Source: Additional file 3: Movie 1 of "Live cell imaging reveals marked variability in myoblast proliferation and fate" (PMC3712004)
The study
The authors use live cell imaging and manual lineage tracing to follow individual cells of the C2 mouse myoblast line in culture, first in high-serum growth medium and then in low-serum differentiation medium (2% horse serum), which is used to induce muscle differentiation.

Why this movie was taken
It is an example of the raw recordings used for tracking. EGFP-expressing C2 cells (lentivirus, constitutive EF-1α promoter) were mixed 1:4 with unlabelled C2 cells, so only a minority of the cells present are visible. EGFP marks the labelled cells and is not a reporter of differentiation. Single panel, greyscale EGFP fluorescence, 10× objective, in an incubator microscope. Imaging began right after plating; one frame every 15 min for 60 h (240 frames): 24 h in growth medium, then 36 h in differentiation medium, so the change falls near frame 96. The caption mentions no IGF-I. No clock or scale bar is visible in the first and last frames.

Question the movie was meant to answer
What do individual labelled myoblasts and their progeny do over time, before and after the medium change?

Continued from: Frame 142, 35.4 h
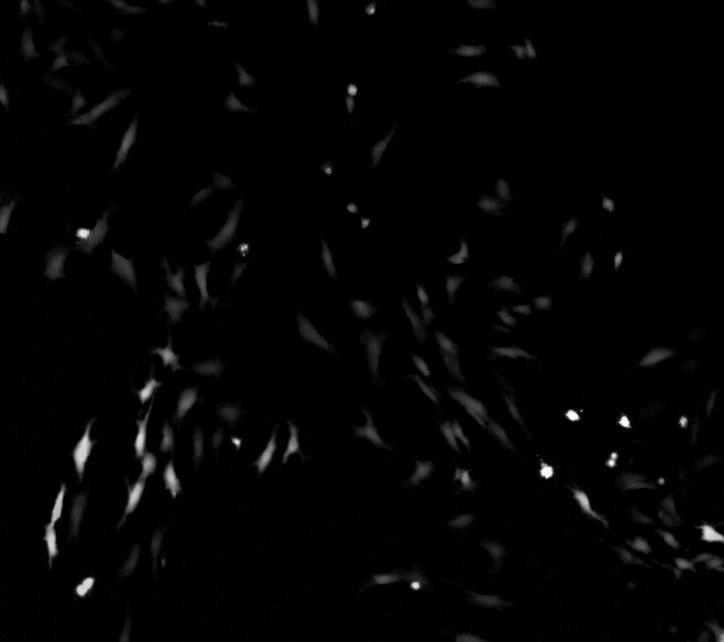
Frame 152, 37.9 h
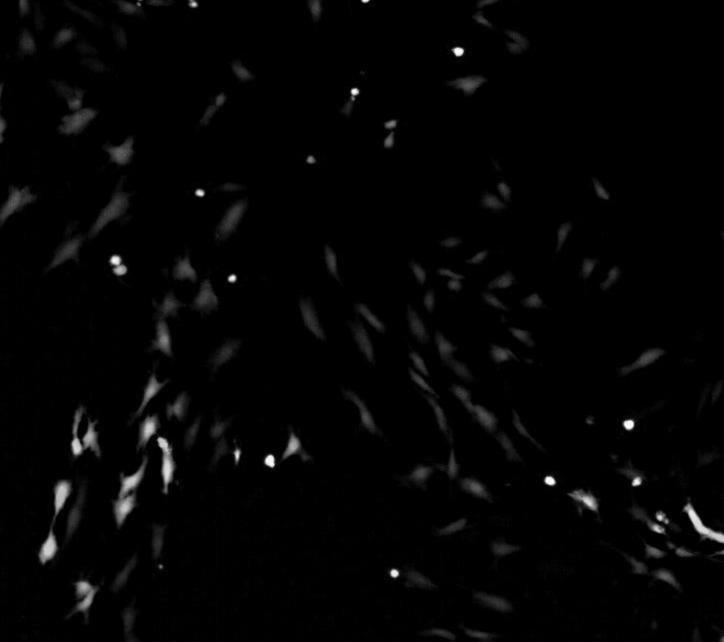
Death is now a clear second outcome beside division, about 12–14 h after serum reduction. The in-line daughter that rounded at lower right threw off blebs and specks by 36.7 h, leaving a small sphere. One of the two bright spindles beside the small angular cell was still spread at 36.7 h, then a cluster of blebs at 37.2–37.4 h and a tight sphere at 37.9 h. Caspase-activated actomyosin contraction, as in apoptosis, probably drives this. Its triangular neighbour stayed spread, so death is selective. The earlier collapsed daughters became spheres, and one had lost its signal or detached by 37.4 h, strengthening their reading as deaths.

Other cells still complete mitosis smoothly: the bright lower-left cell rounded at 35.9 h and had respreading daughters by 37.2 h. The upper-central spindle also divided, and a broad left-hand cell is now two-lobed.

The bright right-edge cell has stretched into a long curved band. Elongation or overlap is possible; EGFP alone does not show differentiation or fusion.

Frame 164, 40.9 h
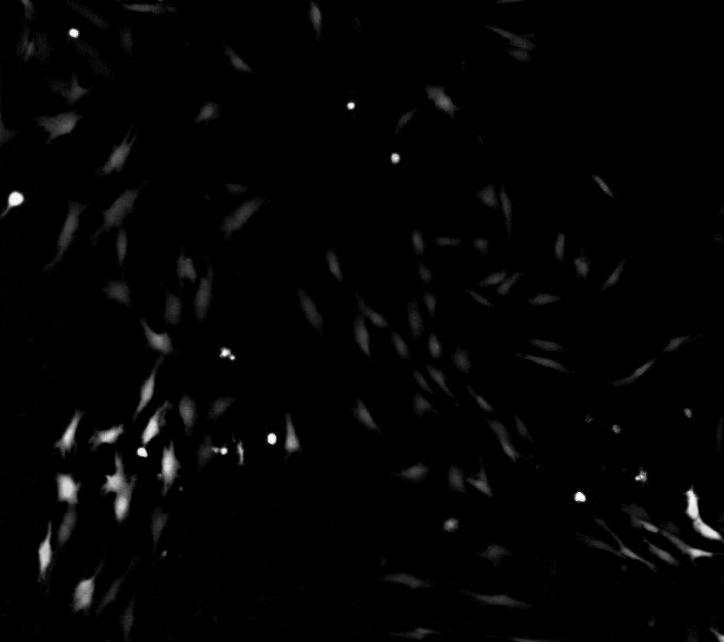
Death is now widespread among the myoblasts about 14–17 h after serum reduction, while a few still complete division. A dim spindle above the lower-left group was intact at 39.4 h and a cluster of blebs at 39.9 h. The spread cell at lower right, probably sister to the earlier dying in-line daughter, blebbed by 38.9 h and was spherical by 39.4 h. One upper-central daughter had respread by 38.4 h but became a sphere at 40.9 h; only about four hours after division, death is likelier than another mitosis. Its sister is still spread. Several older spheres lost their signal, probably through lysis or detachment.

The right-hand spindle, however, rounded at 38.4 h, was elongating by 38.9 h and now has slender daughters in line. The broad left-hand cell's daughters also respread. The left-edge cell has just rounded; its fate is open.

Surviving central cells lie in parallel streams. Alignment can precede fusion, but contact guidance also explains it. The right-edge band now has a waist, favouring two overlapping cells over a myotube.

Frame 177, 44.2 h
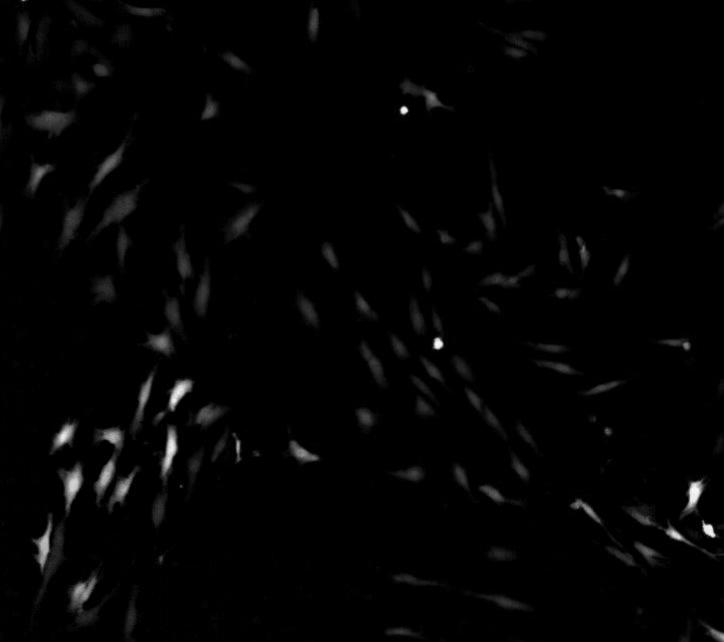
About 17 to 20 h after serum reduction, myoblasts are still dividing, most clearly among dim cells at the upper left. One rounded at 41.9 h, was two-lobed at 42.2 h and had respread by 42.4 h; a neighbour was round at 43.4 h and two-lobed at 43.7 h, and a third has just rounded. S, G2 and M seldom last this long, so these cells probably passed G1 in 2% serum. EGFP cannot show how many others have arrested.

Death continues. In the central stream, one spindle was intact at 43.2 h, a cluster of blebs at 43.7 h and a compact sphere at 44.2 h, so even an aligned cell can die while its neighbours stay spread. At the upper centre, the sister of the daughter that rounded at 40.9 h collapsed by 42.4 h, over five hours after their division. Older dead spheres vanished one by one, several within half an hour, as membrane rupture, detachment or perhaps engulfment would produce.

The rounded left-edge cell was respreading by 41.4 h and is now a single triangular cell; a sister could lie beyond the edge. The bright overlapping lower-left cells separated, again without fusion. The right-edge band was indeed two cells: the lower rounded by 43.7 h, heading for mitosis or death, while the upper stayed spread.

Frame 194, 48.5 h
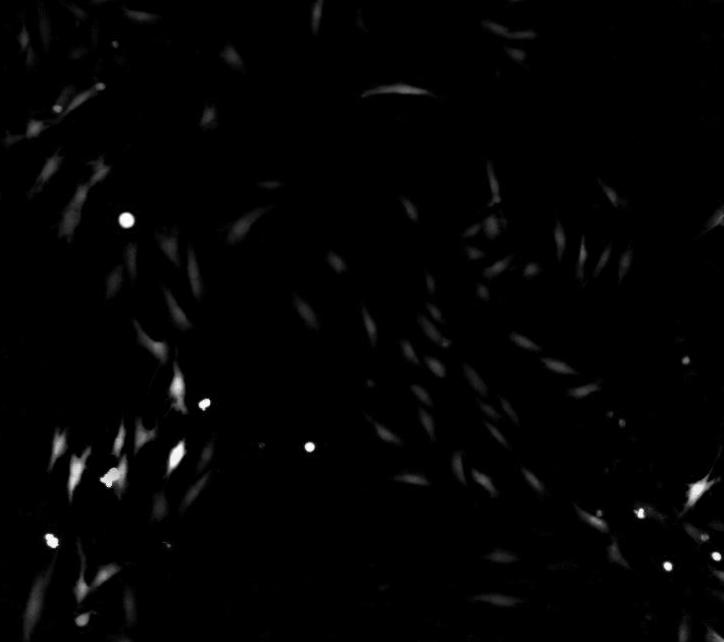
Division and death continue side by side 20–24 h after serum reduction. A broad upper-left cell was two-lobed at 45.2 h, a bright lower-left cell at about 45.9 h and a left-hand spindle at 46.9 h, and each left respreading daughters within about an hour. With cycles of roughly 11–16 h, this is late for cells committed before the change, so 2% serum probably let some pass G1.

The triangular cell right of the lower-left group, probably the survivor noted earlier, was spread at 46.2 h, blebbing at 46.9 h and a sphere by 47.7 h. A bright lower-left spindle collapsed between 47.7 and 47.9 h, and cells in the central stream, bottom and lower right did the same, several then losing their signal. The rounded right-edge cell never respread, favouring death. In the lower-left group, one cell, possibly a daughter of the 45.9 h mitosis, has become an irregular cluster of lobes, probably blebbing. The fate of a large left-hand cell, rounded since about 47.4 h, remains open.

Most survivors stay as aligned, separate spindles. The upper-central cell drew out into a smooth, slender arc, possibly early differentiation, but migration or overlap could look the same. I see no clear fusion.

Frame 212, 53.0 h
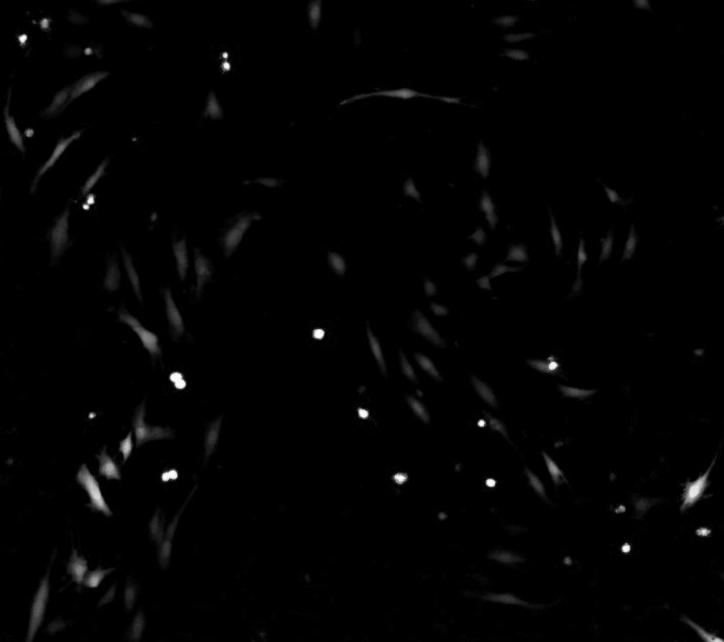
Death now dominates, 25–29 h after serum reduction, and it reaches cells that have just divided. The bright lower-left cell was two-lobed at 49.2 h and its respread progeny overlapped as one long body through 50.7 h. By 51.5 h there were two blebbing clusters, then two spheres. The large left-hand sphere also divided, but slowly: it stayed round for over an hour, was two-lobed at 48.9 h and left two spread daughters, which both blebbed at 50.7 h.

Two pairs of sisters each dying in step again suggest inherited state or shared surroundings. In a drug-treated cancer line, sisters' death times were correlated, and distance alone did not explain their shared fates [PMC6299096]. Low survival signalling may make cells vulnerable as they leave mitosis.

Long-spread cells also collapsed, including a dim central spindle by 52.2 h and several in the aligned stream. The lobed lower-left cell was gone by 49.7 h, as a dying cell would be. The bright cell above the lower-left group contracted and is now smoothly two-lobed, either dividing or dying.

The upper-central arc has lengthened into a thin bipolar cell with one central swelling, probably its nucleus. That strengthens, without proving, early differentiation; it shows no fusion.

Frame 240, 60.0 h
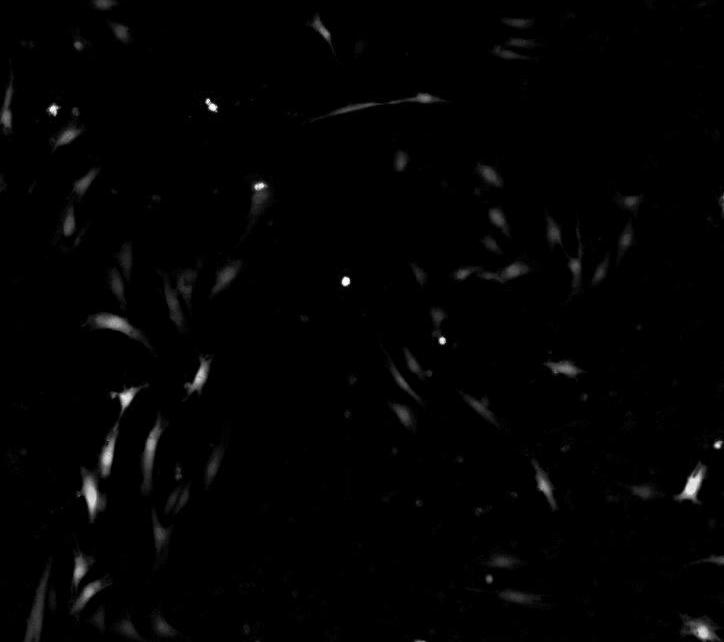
The movie ends 36 h after serum reduction with myoblast death still outpacing division, and one late division shows that sisters need not share a fate. The two-lobed cell above the lower-left group was dividing: its daughters had respread by 54.2 h and lay in line at 55.2 h. By 56.5 h one had collapsed to a sphere, whose signal was gone at 60.0 h, while its sister stayed spread. Unequal survival signalling or caspase thresholds could tip such sisters apart.

Several long-spread cells in the upper left and central stream also became spheres or blebbing clusters and often faded within hours, probably through apoptosis followed by lysis or detachment. A second dim central spindle, still spread at 58.2 h, has rounded; its fate is open.

The slender arc cell persists and is now more than twice as long as at 47 h, its single swelling shifted toward one end, as a moving nucleus would be. Most survivors remain separate spindles. I see no clear myotube, though fusion with unlabelled neighbours could go unnoticed, so arrested, differentiating and reserve cells cannot be distinguished.

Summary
Myoblasts balance division, survival and differentiation according to serum signals, and constitutive EGFP lets a labelled minority be followed. The round, newly plated cells spread and polarised within about 4 h and began dividing by 5 h. In growth medium they crawled between mitoses, with surges around 13–19 h. Dividing cells withdrew their processes, rounded and furrowed within about half an hour, and their daughters then respread, often along retained fibres. Traced cycles took about 12 h in two central sisters and 16 h in one lower-left lineage.

Division continued after the change at about 24 h, with another burst at 30–33 h. Many of these cells were probably already committed, but a lower-left cell born at about 24 h divided again by 34.6 h, and divisions recurred at 42–49 h, with the last clear one at 53 h. The first likely deaths came at 32–33 h; blebbing and collapse spread by 41 h and dominated by 53 h. Dead cells became spheres that often faded within hours. Labelled bodies rose from roughly 25 to over 100 by 38 h, then fell to about 70, although migration, overlap and dead bodies affect this count. Survivors formed aligned streams of separate spindles, with no clear myotube.

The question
The movie answers this partly. It clearly shows that labelled myoblasts spread, migrate and divide in growth medium (14.3 h, plus mitoses in the surrounding frames), and that after the change their progeny continue dividing, die or survive as spindles. The 26.4 h frame still shows mitosis. At 37.9 h, bright spheres lie among spread cells, and earlier blebbing identifies some of them as deaths, though a single frame cannot separate these from mitoses. At 60.0 h, sparser survivors remain. Overlap and movement across the field edges break many lineages. EGFP cannot reveal arrest, differentiation or fusion with unlabelled cells, and without a constant-serum control the deaths cannot be firmly attributed to serum reduction.

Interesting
1. Three sister pairs died almost together soon after birth (34.6–35.1 h, 50.7 h and 51.5 h), one upper-central pair died about 1.5 h apart (40.9 and 42.4 h), and one late pair split between death and survival (53.0–60.0 h). Inherited survival proteins or shared surroundings could explain the synchrony; in a drug-treated cancer line, sisters' death times were correlated and proximity alone did not explain their shared fates [PMC6299096]. I am fairly confident of the events, not the cause. Caspase-reporter tracking could compare sisters with equally close unrelated cells.

2. Several cells divided 18–29 h after serum reduction (42.2, 43.7, 45.2, 45.9, 46.9, 48.9, 49.2 and 53.0 h). Together with the lower-left cell that was born near the change and divided about 11 h later, this makes G1 passage in 2% serum likely for some cells. The divisions are fairly certain. A FUCCI or CDK2 reporter, with graded serum, would show which cells pass or stop.

3. One upper-central cell became a long, slender arc from about 46 h, more than doubled its length by 60.0 h and kept one apparent nuclear swelling. It could be a differentiating mononucleated myocyte, a migrating cell or overlapping cells; confidence is low. A myogenin reporter with a nuclear label, then myosin heavy chain staining, would test this.

